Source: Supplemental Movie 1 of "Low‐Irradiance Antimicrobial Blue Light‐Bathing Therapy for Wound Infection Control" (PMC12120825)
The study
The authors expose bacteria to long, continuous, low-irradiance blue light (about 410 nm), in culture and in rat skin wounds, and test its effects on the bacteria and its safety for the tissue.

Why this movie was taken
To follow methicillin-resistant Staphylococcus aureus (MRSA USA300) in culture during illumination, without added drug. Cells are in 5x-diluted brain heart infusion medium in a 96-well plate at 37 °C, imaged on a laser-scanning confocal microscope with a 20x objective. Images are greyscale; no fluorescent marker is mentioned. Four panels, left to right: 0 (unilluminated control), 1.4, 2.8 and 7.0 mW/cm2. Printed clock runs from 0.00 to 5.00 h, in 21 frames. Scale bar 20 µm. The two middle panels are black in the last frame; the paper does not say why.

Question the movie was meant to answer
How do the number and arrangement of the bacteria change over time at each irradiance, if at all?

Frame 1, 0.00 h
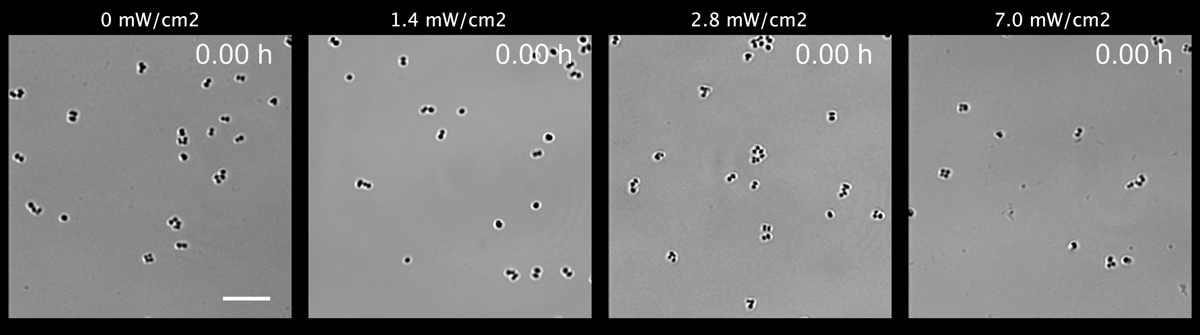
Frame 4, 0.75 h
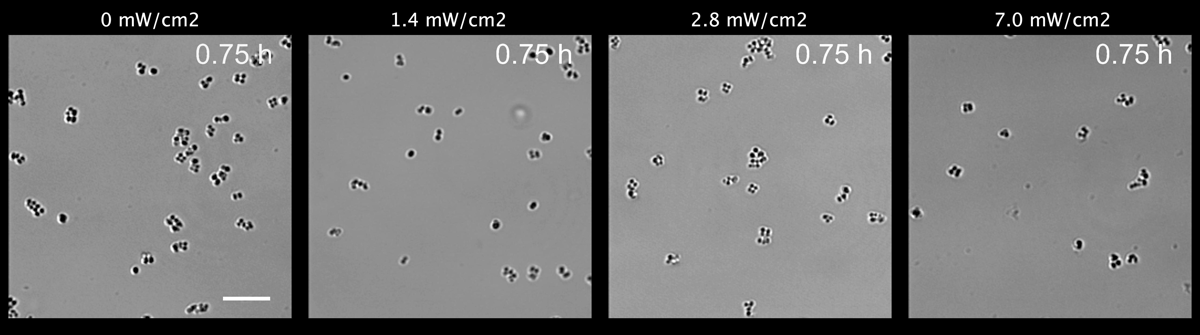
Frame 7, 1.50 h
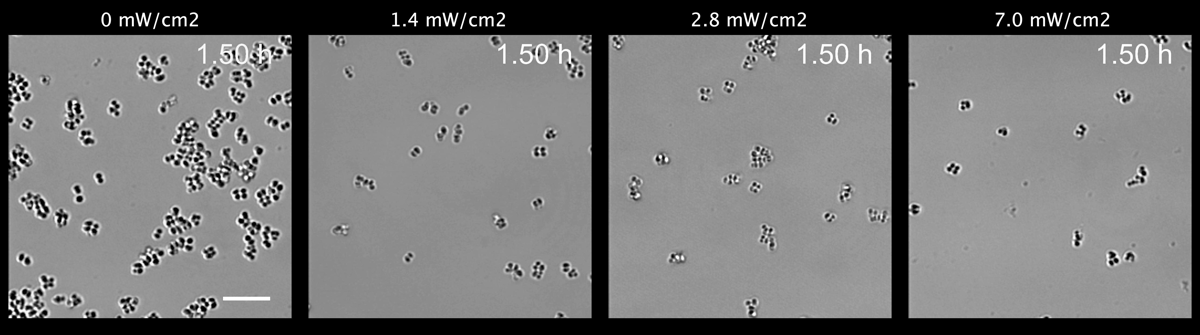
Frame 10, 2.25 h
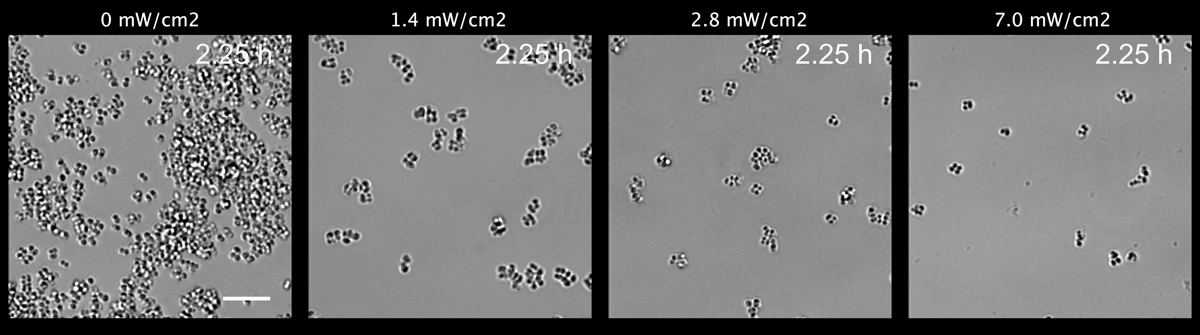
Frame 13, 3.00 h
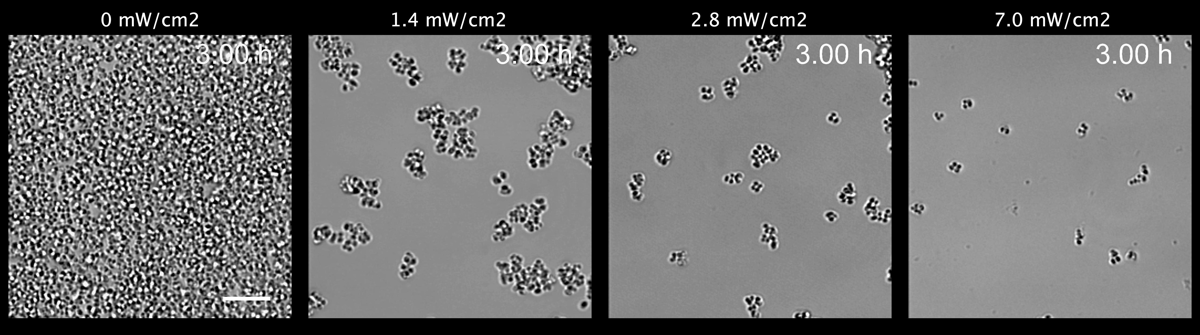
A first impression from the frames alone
Before stalling, interior cells complete about one round of division, apparently with little growth in mass. Seen: the small pair becomes a tetrad by 0.50 h, the oval single becomes two and then about three cells by 0.75 h, the left pair resolves into about four or five lobes, and the largest cluster goes from about seven to roughly a dozen cells. Most then barely change up to 4.00 h. The tetrad's cells look smaller than the founding pair and stay small. The gain is about two- to threefold whether the founder is one, two or seven cells. Inference: septation already under way, or already committed, runs to completion while cell growth stops (reductive division). The similar gain across founder sizes argues against strong protection by the small clusters themselves. Focus changes and overlap limit the size and number estimates.

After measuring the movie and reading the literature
Blue-lit bacteria divide about once, then stop
Under steady blue light, 9 of 10 tracked MRSA clusters in the middle of one field gained at least half again as many visible cells within about an hour and a half and then largely stopped, but the daughters were not measurably smaller for long, so dividing without growing is not shown.

The claim needs two things this movie cannot give: the volume of single cells and whether a septum was present when the light came on. The objective is 0.5 NA and nothing is labelled. What can be tested is number, spacing and projected area.

Number is as the reader said, in one field. At 2.8 mW/cm2, 9 of 10 interior clusters gained at least half again as many visible cells by 0.75-1.5 h. Their sum reached 2.2 times the start at 1.5 h and stayed at 2.0-2.2 to 4 h. The small pair becomes a tetrad by 0.50 h and remains one. The stop is not clean: one cluster gained nothing, four of ten rose a further 20% or more after the first 1.5 h, and three edge clusters kept growing. The unlit control doubles by about 0.75 h and keeps going.

The pattern repeats at 7.0 mW/cm2 in six trackable clusters, at about 1.6-fold, and in the catalase mutant at 7.0, near 1.9-fold. It is absent in both lit panels with the scavenger DMTU.

That daughters stay small is not supported. Spacing between neighbours averaged 1.90 um at the start, 2.08 um at 1-2 h, and 1.95 um in growing controls. It rose in 7 of 9 clusters (p=0.10), so I claim only that it did not fall. Area rose more than the no-growth expectation in 8 of 10. The detector would have seen a full no-growth shrinkage: shrinking the image gave 1.61 um, and model tetrads showed no floor.

One measurement speaks for the reader. Between 0.5 and 2 h, area at equal cell number was about 15% below control, returning to 0.99 by 3-4 h; the 7.0 panel showed no such deficit. The tetrad was also tight at first, then loosened. A brief lead of division over growth is possible, and so are focus changes. Daughters rounding up could also raise spacing without growth. Reductive division is therefore unsupported, not excluded.

Gain did not depend on founder number, but ten clusters with gains of 1.0-3.5 say little about protection by clustering.

I infer that cells leaving stationary phase complete about one ordinary round, some already septated, before oxidative damage halts them. Figure 1f and 1j already plot the small rise and plateau. The text checks mW/cm2 a complete halt and gives 2.8 a 128-min doubling time, which hides the early round, the stall and the late edge growth. The nearest outside parallel is origin separation in a few blue-light-arrested B. subtilis. Real in number, ordinary in kind, mechanism untested.

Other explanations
1. Reductive division, septation finishing while growth stops (first reader): about 15%. For: area 0.85-0.86 of control at equal number at 0.5-2 h; tight young tetrad. Against: 8 of 10 clusters expand beyond the no-growth expectation; spacing is not below founders or control. Not excluded: daughters rounding up and moving apart could raise spacing, and defocus could raise area.
2. Mainly unmasking of septa present at the start: about 15% as main cause, likely a contributor. For: closely set cells merge into one lobe in the optical model; elongated founders; early gain. Against: area also rises 1.5x. Not testable without a wall stain.
3. Focus or counting artefact: about 5%. For: focus changes between frames. Against: the tetrad is plain by eye in frames from 0.50 h; plateau stable for 2.5 h.
4. Protection by clustering: under 5% for interior clusters. Against: no relation to founder number, but n=10 has little power.

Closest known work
Nearest, opened: the source, PMC12120825, whose Figure 1f,j plots the same plateau. Left as new: only per-cluster gains and size proxies, and these argue against the proposed mechanism.
PMC7193368 (opened): blue and violet excitation arrests B. subtilis, E. coli and C. crescentus. B. subtilis growth stopped within 3-5 min, yet 4.5% of 300 cells showed separated sister origins, read as the cell cycle continuing without growth. Same: light arrest with some cycle events continuing. Differs: other species, intense laser, origin separation rather than division.
PMC12272431 (opened): review of S. aureus division; background, no light.
PMC6698664 (abstract only): H2O2 arrests E. coli growth immediately, then recovery; no division count.
PMC10264887, PMC13649102 (abstracts only): killing efficacy.
Nine title/abstract searches found no count of S. aureus divisions before light arrest; they cannot exclude one.

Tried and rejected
Whole-panel counts at 2.8 were rejected because the growing edge dominates late. Area per lobe alone was rejected because halos inflate small clusters. Late growth against horizontal position gave no trend (rho 0.03, p=0.91) although the three edge clusters plainly grew, so an edge gradient is not demonstrated statistically. Spacing against control: no significant difference (2.8 p=0.06, 7.0 p=0.32); against own start p=0.03 unpaired, 0.10 paired. Area ratio at 7.0 was 1.21 at start and 1.05 later, with no deficit. Tracks lost to merging or newly landed cells were left out of N/N0. Checks returned no printed numbers and were rerun as a check.

